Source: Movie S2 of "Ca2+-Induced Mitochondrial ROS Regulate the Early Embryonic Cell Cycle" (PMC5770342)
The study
The authors use Xenopus oocytes, eggs and early embryos to ask whether reactive oxygen species (ROS), including hydrogen peroxide, change around egg activation and fertilization, where they come from, and whether they matter for early development.

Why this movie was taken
It is a check on a genetically encoded hydrogen peroxide sensor, using an independent chemical assay. Amplex Red (AR) reacts with hydrogen peroxide in the presence of horseradish peroxidase (HRP) to give a fluorescent product, resorufin. Unfertilized albino eggs (called oocytes in the movie legend) were injected with AR only (left panel) or AR with HRP (right panel). The round objects are the injected eggs. Green is a pseudocolour for fluorescence through a DSR filter on a Leica M205FA stereomicroscope. Images were taken every 1 min after injection; the file repeats some frames (about 51 distinct of 124). No clock or scale bar is visible in the frames supplied, and total duration is not stated.

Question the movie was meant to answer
Does fluorescence in the injected eggs change over time after injection, and does it differ between AR only and AR with HRP?

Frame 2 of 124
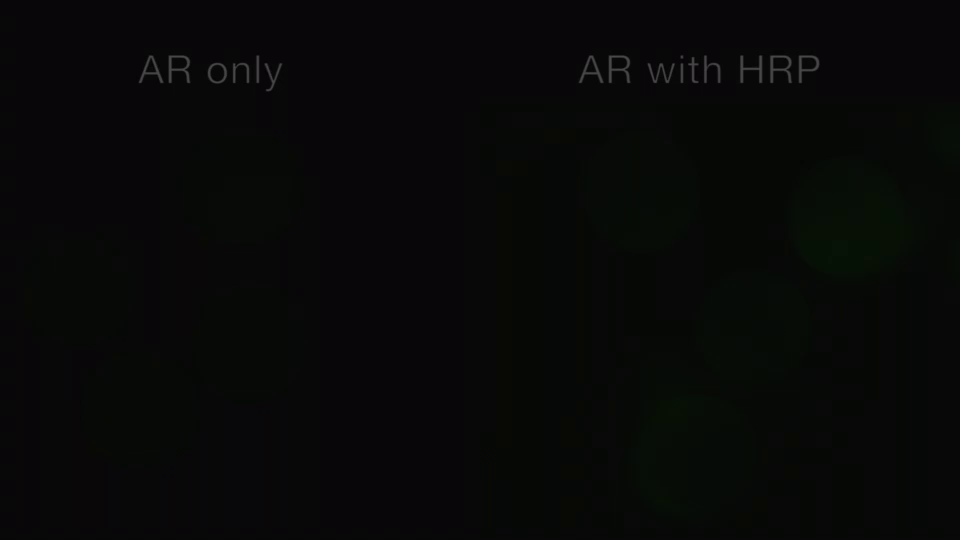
Each sphere is an unfertilized Xenopus egg, a single yolk-filled cell normally held in metaphase of meiosis II until sperm entry raises its calcium. Needle wounding can also trigger that calcium rise if external calcium enters, so injection may itself activate these eggs, though nothing here yet shows that it has. Hydrogen peroxide in such a cell reflects a balance between production, with mitochondria and NADPH oxidases as candidate sources, and removal by catalase and peroxiredoxins. HRP uses the peroxide to oxidize Amplex Red to resorufin. Because resorufin is not readily turned back into Amplex Red, its signal should add up over time, so the rate of rise matters more than brightness. The AR-only eggs test how much conversion happens without added HRP, for instance by endogenous peroxidases or esterases. Albino eggs lack the pigment that would mask the signal.

The eggs' near-darkness cannot yet be read as little resorufin, because the panel lettering is dim grey too and the picture is probably still fading in. The comparison between groups is safer: HRP eggs already exceed the AR-only eggs, which barely stand out from background, so some Amplex Red has probably been oxidized, in the eggs or in the injected mixture. HRP eggs differ among themselves, and the brightest is stronger on one side, perhaps reflecting dose, time since injection or incomplete spreading from the injection site.

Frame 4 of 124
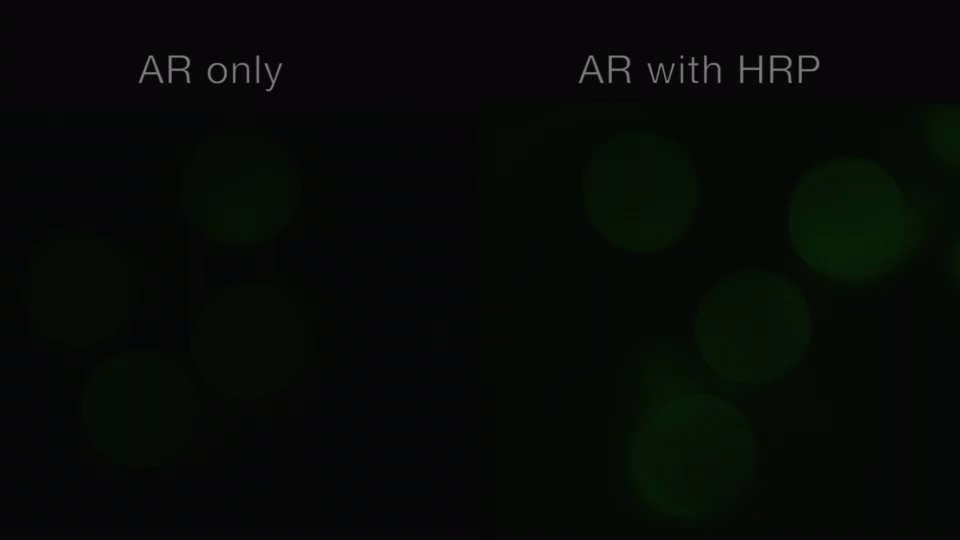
The eggs cannot be said to have made more resorufin over this interval, because the white panel labels brighten along with them as the movie fades in from black.

The comparison between groups still holds, since both are fading in: HRP eggs exceed AR-only eggs, as expected if added peroxidase couples the egg's hydrogen peroxide to Amplex Red oxidation. AR-only eggs are now discernible above background, which could reflect autofluorescence from yolk, trace resorufin in the reagent, or slow conversion by the egg's own enzymes.

In two HRP eggs, a diffuse glow extends past one edge. Some reagent or resorufin has probably leaked from the injection wound, although out-of-focus light could contribute. Their one-sided signal may therefore lie partly outside the cell, rather than showing where peroxide is made.

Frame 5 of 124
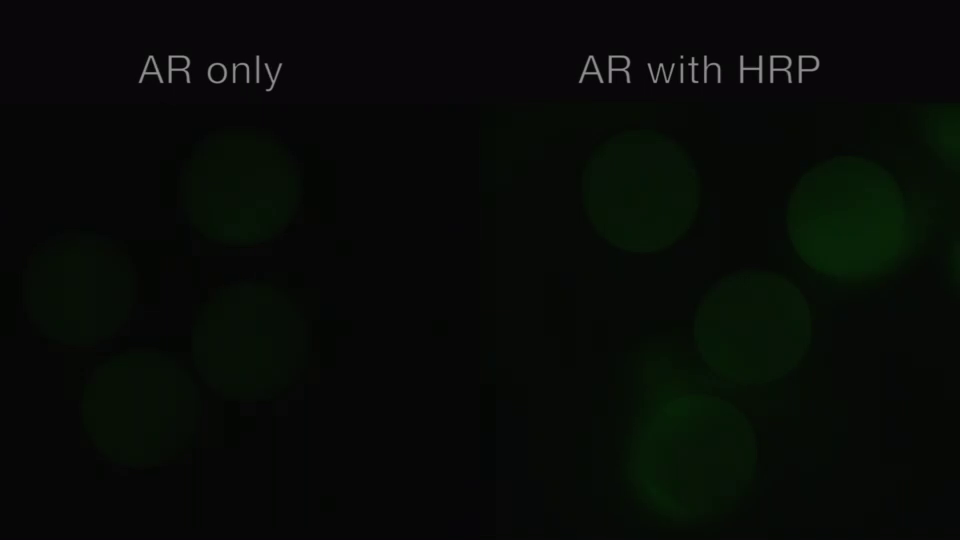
The eggs show no resolvable change in resorufin: the labels brighten again along with the cells, so this is still the fade-in. At most about a minute of biology separates the two frames, and they may even repeat the same exposure. The ranking holds, with the HRP eggs generally above the AR-only eggs and the same two HRP eggs strongest, their halo still hugging the same side without clearly spreading.

One AR-only egg is also slightly brighter along one edge. A one-sided signal therefore does not require added peroxidase, and could come from an uneven reagent deposit, slow diffusion through yolk-packed cytoplasm, or autofluorescence that differs between the yolk-rich vegetal half and the animal half. This further weakens any reading of the asymmetry in HRP eggs as a local source of hydrogen peroxide. Whether peroxide is being made continuously can be judged only once the labels reach steady brightness.

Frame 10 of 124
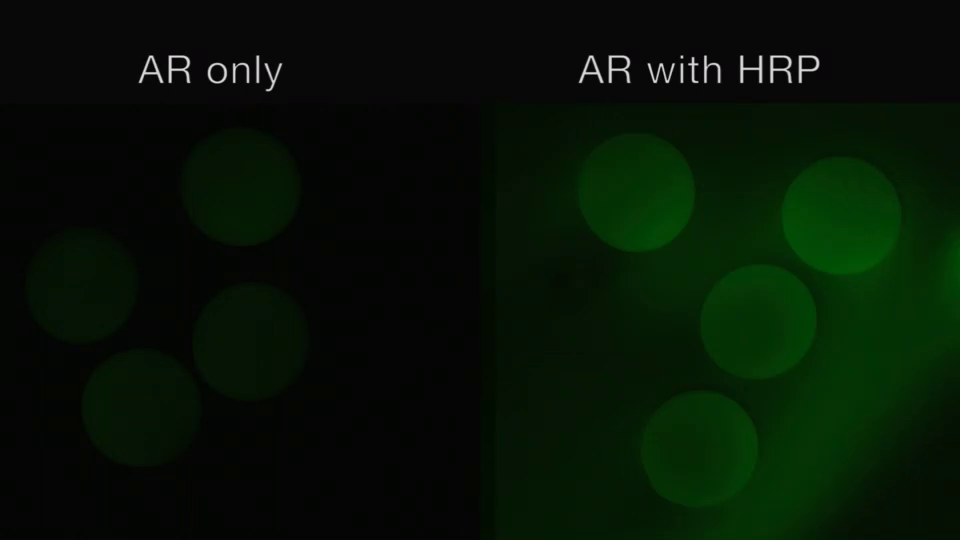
The HRP eggs are now accumulating resorufin. They brighten well beyond the shared fade-in, while the AR-only eggs barely gain, so this is the first rise that can't be put down to the fade. The simplest reading is that HRP is using hydrogen peroxide to oxidize Amplex Red, a reaction the egg's own enzymes carry out only weakly.

The product is not confined to the cells. The halos beside two eggs give way to diffuse streams that reshape and extend through the medium, as dye carried by fluid flow would. That favours leakage over out-of-focus light as the source of those halos. The lowest egg loses its halo and its place among the strongest, so its earlier signal was probably partly extracellular.

Resorufin may be escaping from the eggs, or leaked HRP and Amplex Red may be reacting with peroxide outside. Medium glow overlapping the eggs adds to their apparent gain, so the intracellular rate remains uncertain.

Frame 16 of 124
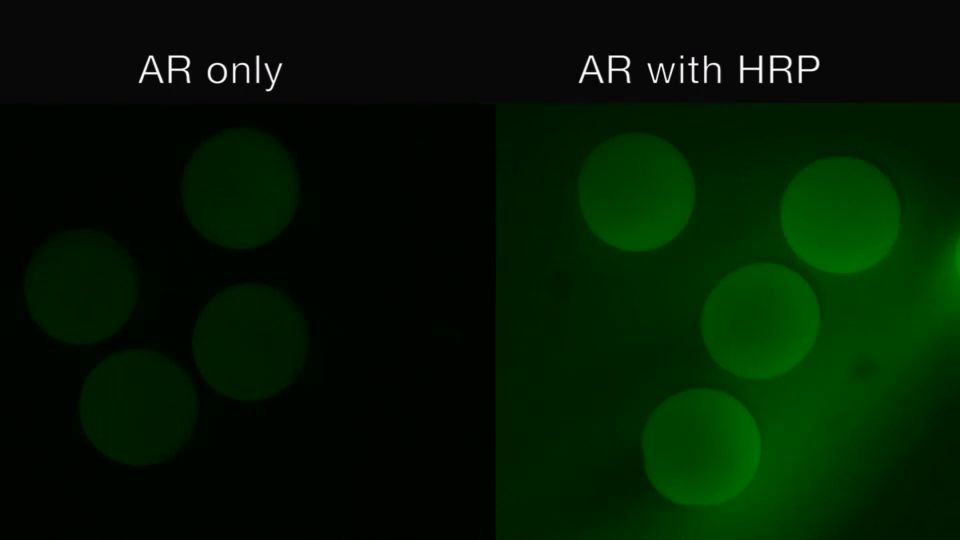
The HRP eggs part company over these one or two minutes. The middle and lowest eggs, which lie along the stream, gain about 45% and 65%, more than the remaining fade-in explains. The other two whole eggs gain only about 25%, no more than the AR-only eggs, whose rise of more than a third is what the last of the fade would give. New resorufin signal is therefore clear only where dye outside the cells is close.

The HRP eggs facing the stream are brightest along the edge nearest it, with a dimmer centre in the middle and lowest eggs. External dye could be entering, sticking to the vitelline envelope or scattering light into the yolk; a cortical source of peroxide is possible but not needed to explain this. Parts of the medium away from the stream also brighten beyond the fade, so product is probably spreading by flow or being made by leaked HRP. The most intense medium glow sits at the field edge, so I probably gave too much credit to the two eggs' halos as the stream's source. A leaking egg or reagent drop out of view could feed it.

Several eggs in both groups shift slightly, which alone does not show activation.

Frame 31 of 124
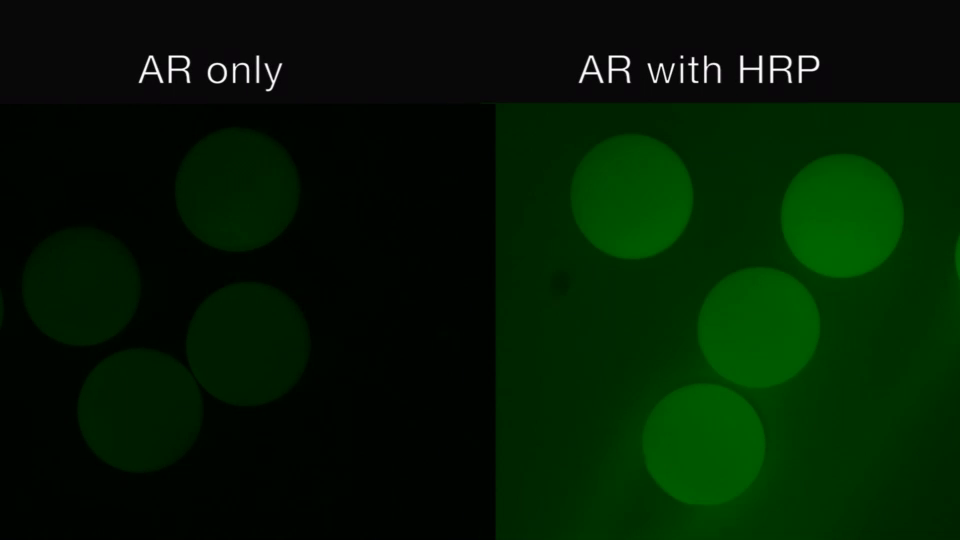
The HRP eggs now hold more resorufin, spread more evenly: over about four minutes (counted from the repeated frames) all four whole eggs gain roughly 10 to 20%. The dim centres of the middle and lowest eggs fill in until they match the rims. HRP in the cytoplasm is probably still using peroxide, with product diffusing through the yolk, since the egg farthest from the stream now gains most and the medium next to the middle egg does not brighten. Uptake of external resorufin remains possible, above all in the lowest egg, where the adjacent medium does brighten. The loss of the bright edges further weakens the idea of a steady cortical peroxide source. AR-only eggs scarcely change.

The stream spreads into a more even glow without much change in the average brightness of the medium, as expected if released dye disperses rather than disappears. The edge of another egg now stands out where the stream was strongest, supporting a leaking cell there.

Eggs in both groups widen by about 3 to 6% without moving apart in proportion, and the middle and lowest HRP eggs draw closer together, so this is not simple magnification. They may be settling and flattening, or taking up water. Since AR-only eggs do it too, HRP is not the cause, and activation remains unproven.

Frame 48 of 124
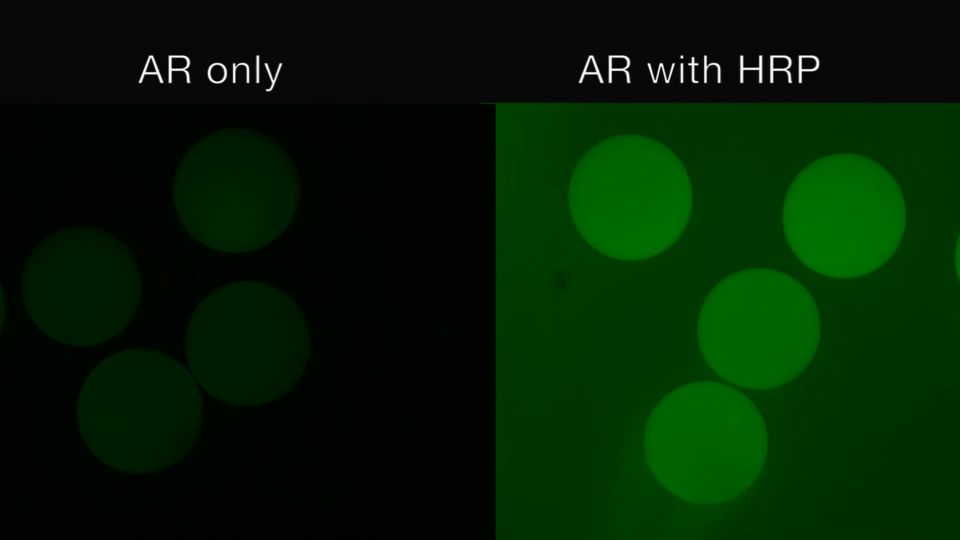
The HRP eggs keep accumulating resorufin without reaching a plateau, so neither Amplex Red nor peroxide has visibly run out over these roughly four minutes. The four whole eggs gain between about 12% and 32%, most in the egg farthest from the old stream, while the two nearest it pause midway before rising again. AR-only eggs stay flat, so the egg's own enzymes convert little dye without added peroxidase. This fits continuing peroxide supply but is not proof of it: illuminated resorufin can itself drive oxidation of Amplex Red and generate peroxide [PMC7954804], which would amplify the signal only where resorufin already exists, and no peroxide-removing control is shown.

The medium brightens too, by about a quarter on average, and most on the side away from the old stream. Resorufin is probably leaving the eggs and mixing, or leaked HRP is making it outside. Part of the eggs' apparent gain may be overlying signal, but each egg also gains relative to the medium beside it, so some of the rise is probably intracellular.

The eggs' widening has nearly stopped. No contraction marking activation is resolved, which says little here because albino eggs lack the pigment whose movement usually reveals it.

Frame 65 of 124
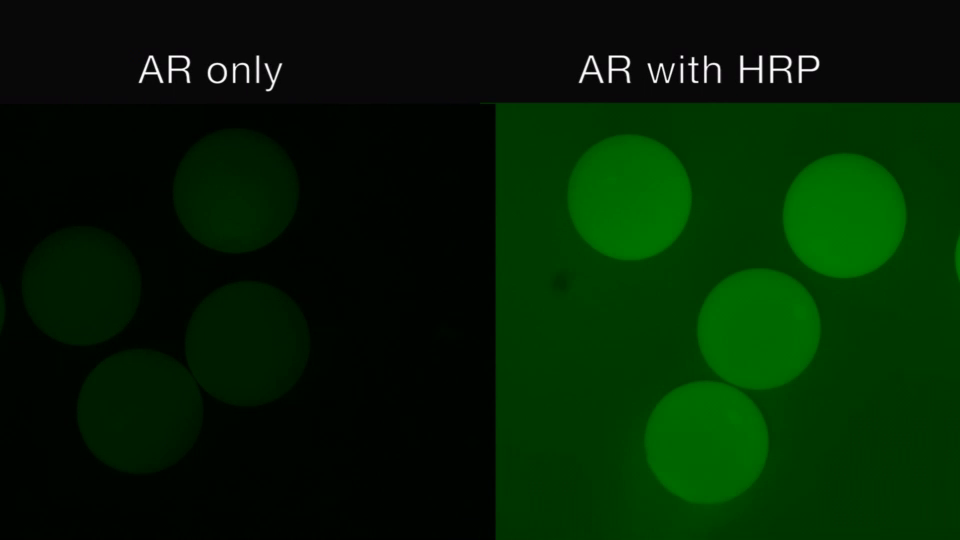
The HRP eggs gain only 3 to 5% over roughly another four minutes, much less than in the previous interval, so net accumulation seems to be slowing. Less available Amplex Red or peroxide, fading HRP activity, or escape of resorufin nearly matching its production could each explain this. Further oxidation or bleaching of resorufin could also contribute, so slowing alone does not show that the eggs are making less peroxide.

The medium becomes more even because its dimmest corner, beyond where the stream ran, brightens by about 15% while the brighter side hardly changes, as expected if dye keeps mixing outward. A faint glow persists below the lowest egg, where leakage may continue. AR-only eggs dip briefly and return to their earlier level, so the dependence on HRP holds.

A small bright spot gradually becomes clearer on the middle and lowest HRP eggs. It could mark reagent at the wound, but its similar position on both eggs also suggests a reflection. The eggs keep their size and show no visible activation contraction.

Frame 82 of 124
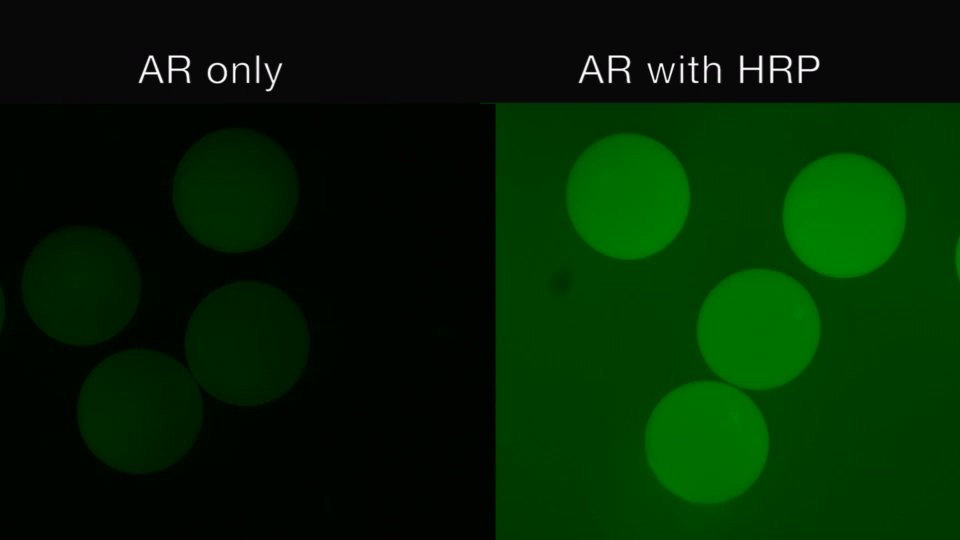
The HRP eggs gain about 5 to 9% in recorded signal over roughly another four minutes, more than in the previous interval, so no plateau has been reached. How much of this is new resorufin is uncertain. AR-only eggs brighten by about 18% over the same images, and both groups share a dip before the last step up, so lamp or video variation probably contributes alongside peroxide chemistry. Slow conversion by the egg's own enzymes could also lift the AR-only eggs, but it would not explain the dip, since resorufin should accumulate.

The medium around the HRP eggs rises by about a tenth and stays nearly uniform, which fits further mixing of released dye but carries the same uncertainty. The glow beneath the lowest egg weakens only slightly relative to its surroundings. A small continuing leak there remains possible, as does stray light from the egg itself.

AR-only eggs remain far dimmer, preserving the dependence on HRP. The eggs keep their size and outline, with no resolved activation contraction.

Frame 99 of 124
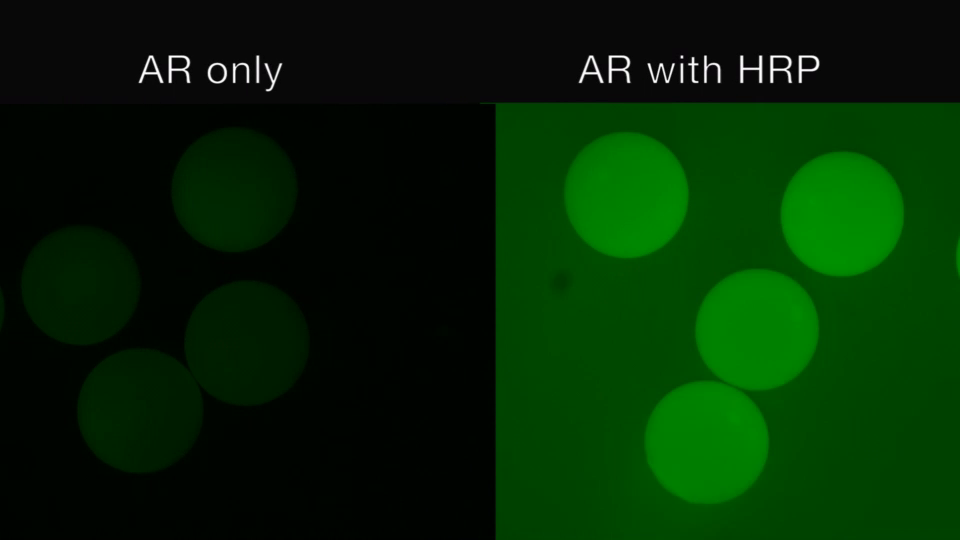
The HRP eggs gain 11 to 14% in resorufin signal over roughly four more minutes, rising in every new image with the largest step between two neighbouring ones. AR-only eggs fall about 7% at first and then hold, so the HRP rise runs against theirs and is not a brightening of the whole movie. All four whole HRP eggs rise together, which fits peroxidase still oxidizing Amplex Red, with neither dye nor peroxide exhausted.

The largest step, about 4 to 8%, is probably not a burst of peroxide. Separate eggs have no evident reason to respond in the same minute, and the medium brightens in about the same proportion, while AR-only eggs do not share it. A change in lamp output or encoding confined to the HRP recording could exaggerate a slow rise. The medium's gain also fits continued mixing of escaped resorufin, so the intracellular rate remains unresolved.

The eggs keep their size and smooth outline, with no visible sign of activation.

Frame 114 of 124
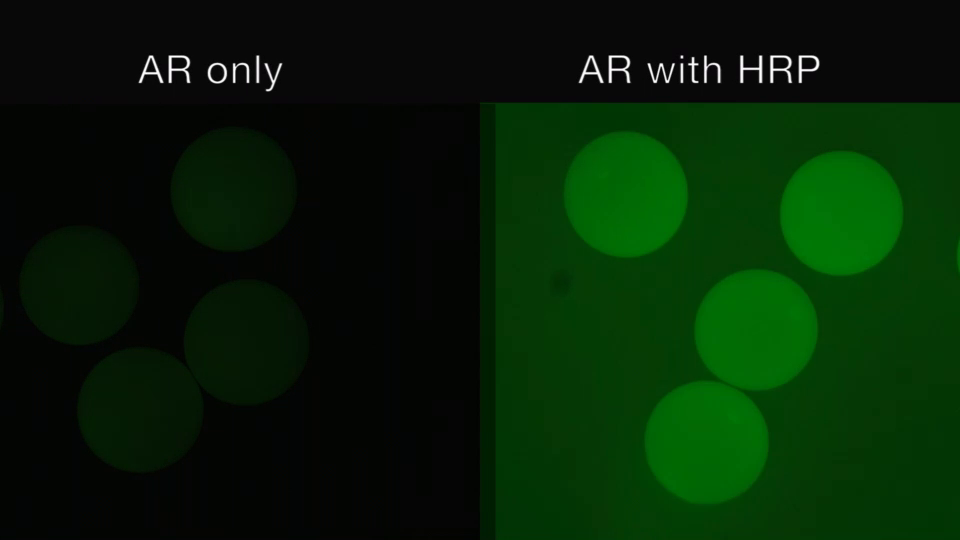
The HRP eggs gain only about 3% more before the picture begins to dim, over roughly two usable minutes. AR-only eggs gain by nearly the same proportion, so this last increase can't be credited to peroxidase; the eggs may be near a balance between resorufin output and loss, substrate may be running low, or the window may be too short to tell.

The dimming that follows is not loss of dye from the cells. HRP eggs, their medium and AR-only eggs all fall together from the same frame on, and a signal appears in the formerly dark gap between panels, so the image layers are being faded out in editing while the lettering stays lit. Bleaching or over-oxidation of resorufin would not explain that gap, and escape from the eggs should not dim the medium.

HRP eggs remain far brighter than AR-only eggs, so the signal depends on peroxidase, although its dependence on the egg's own peroxide would need a catalase control. The eggs keep their size and smooth outline, with no resolved activation contraction.

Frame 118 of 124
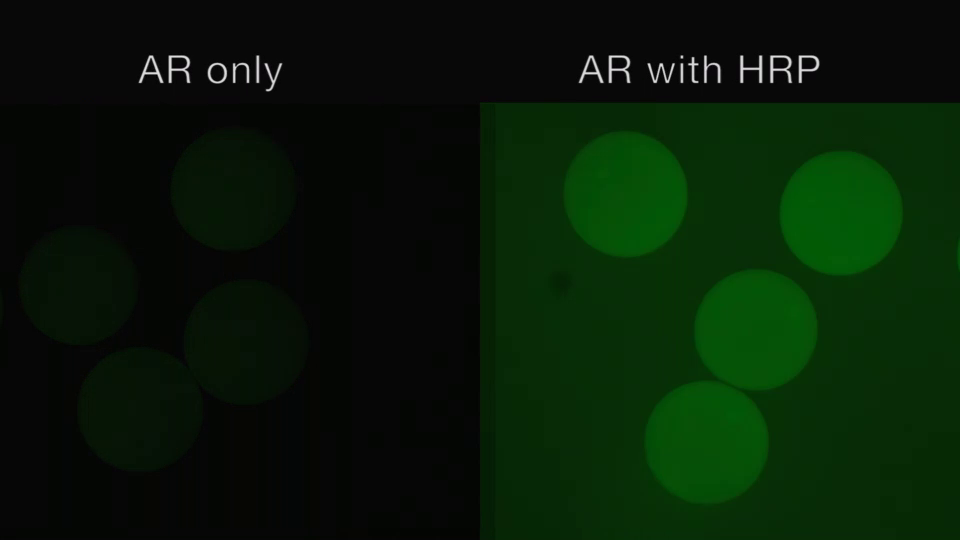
The eggs show no resolvable change in resorufin. The HRP eggs and the medium dim together step by step, and now the white labels turn grey as well, so the whole movie is fading out. Bleaching, escape of resorufin or a fall in peroxide cannot be judged from here on.

The fade leaves the group difference visible: HRP eggs remain well above their medium, while AR-only eggs are barely visible. The size of that difference should not be read here, because the AR-only panel fades somewhat faster. Resorufin build-up therefore still depends on added peroxidase, as expected if peroxide in the eggs is the oxidant, although leakage and light-driven oxidation remain uncontrolled here. The eggs keep their size, smooth outline and positions, so nothing suggests lysis or a visible activation contraction.

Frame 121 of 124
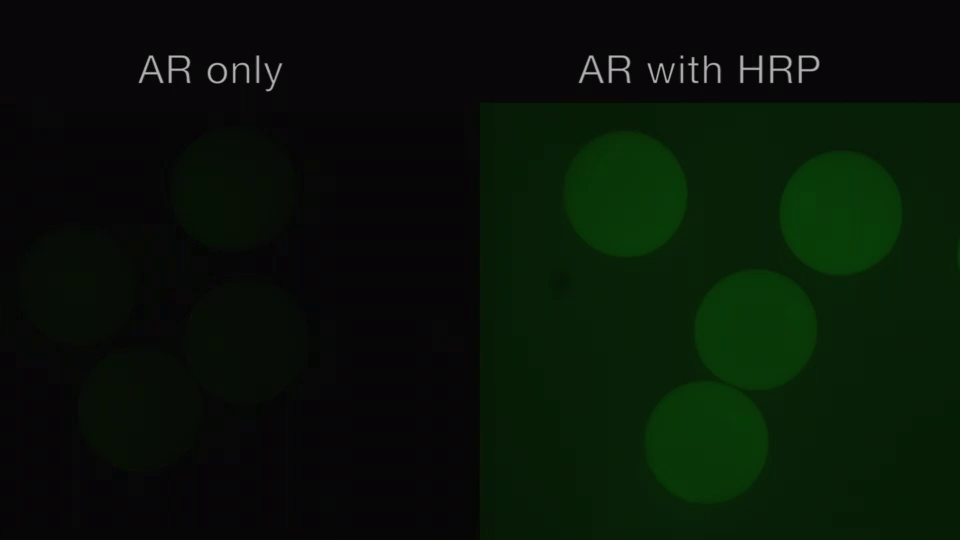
The eggs show no interpretable change in resorufin: the HRP eggs, their medium and the panel labels all darken step by step, so the fade-out is simply continuing, and no second image emerges beneath the eggs.

The HRP eggs still stand clear of their medium while the AR-only eggs have almost vanished, though the AR-only panel fades faster and was dimmer to begin with. The movie's answer therefore rests on the earlier, steadily lit frames: resorufin signal rose in eggs given peroxidase, unevenly, with a pause and a later renewed rise, and by far less without it. That fits hydrogen peroxide being available to HRP in these eggs, but not how much the eggs themselves made. The eggs keep their outlines and positions, with no sign of lysis or an activation contraction.

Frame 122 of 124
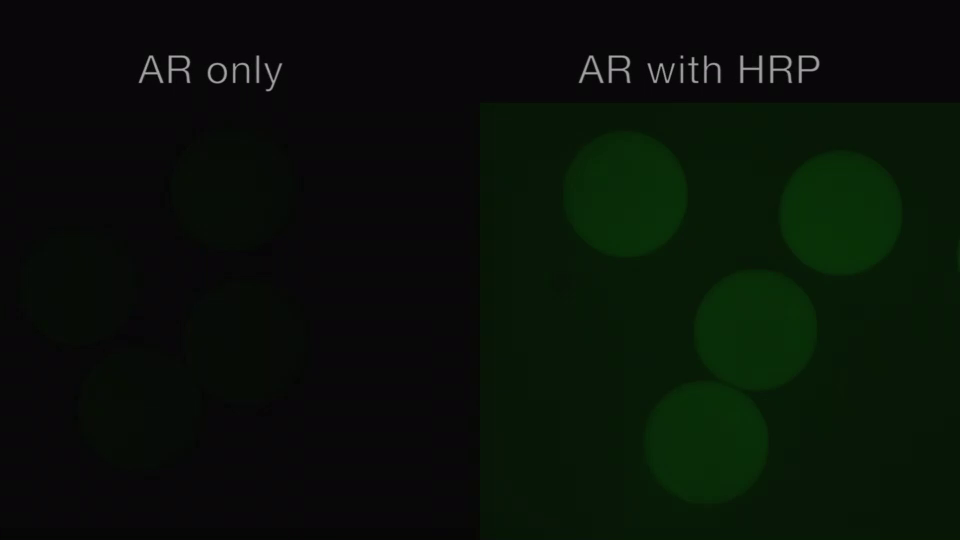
The eggs show no interpretable change in resorufin: the HRP eggs, their medium and the panel labels all lose another step of brightness together, so this is still the fade-out. At most about a minute of biology separates the two frames, and they may even repeat the same exposure. Chemical loss of resorufin, or its escape from the cells, would not darken the lettering.

The faint patches now appearing inside the HRP eggs have straight, blocky edges that ignore cell shape, so they are compression at low signal rather than pockets of peroxide or dye. The near-disappearance of the AR-only eggs likewise says nothing about their chemistry. HRP eggs still stand above their medium, and all the eggs keep their outlines and positions, so the earlier conclusion of peroxidase-dependent resorufin build-up is neither strengthened nor weakened.

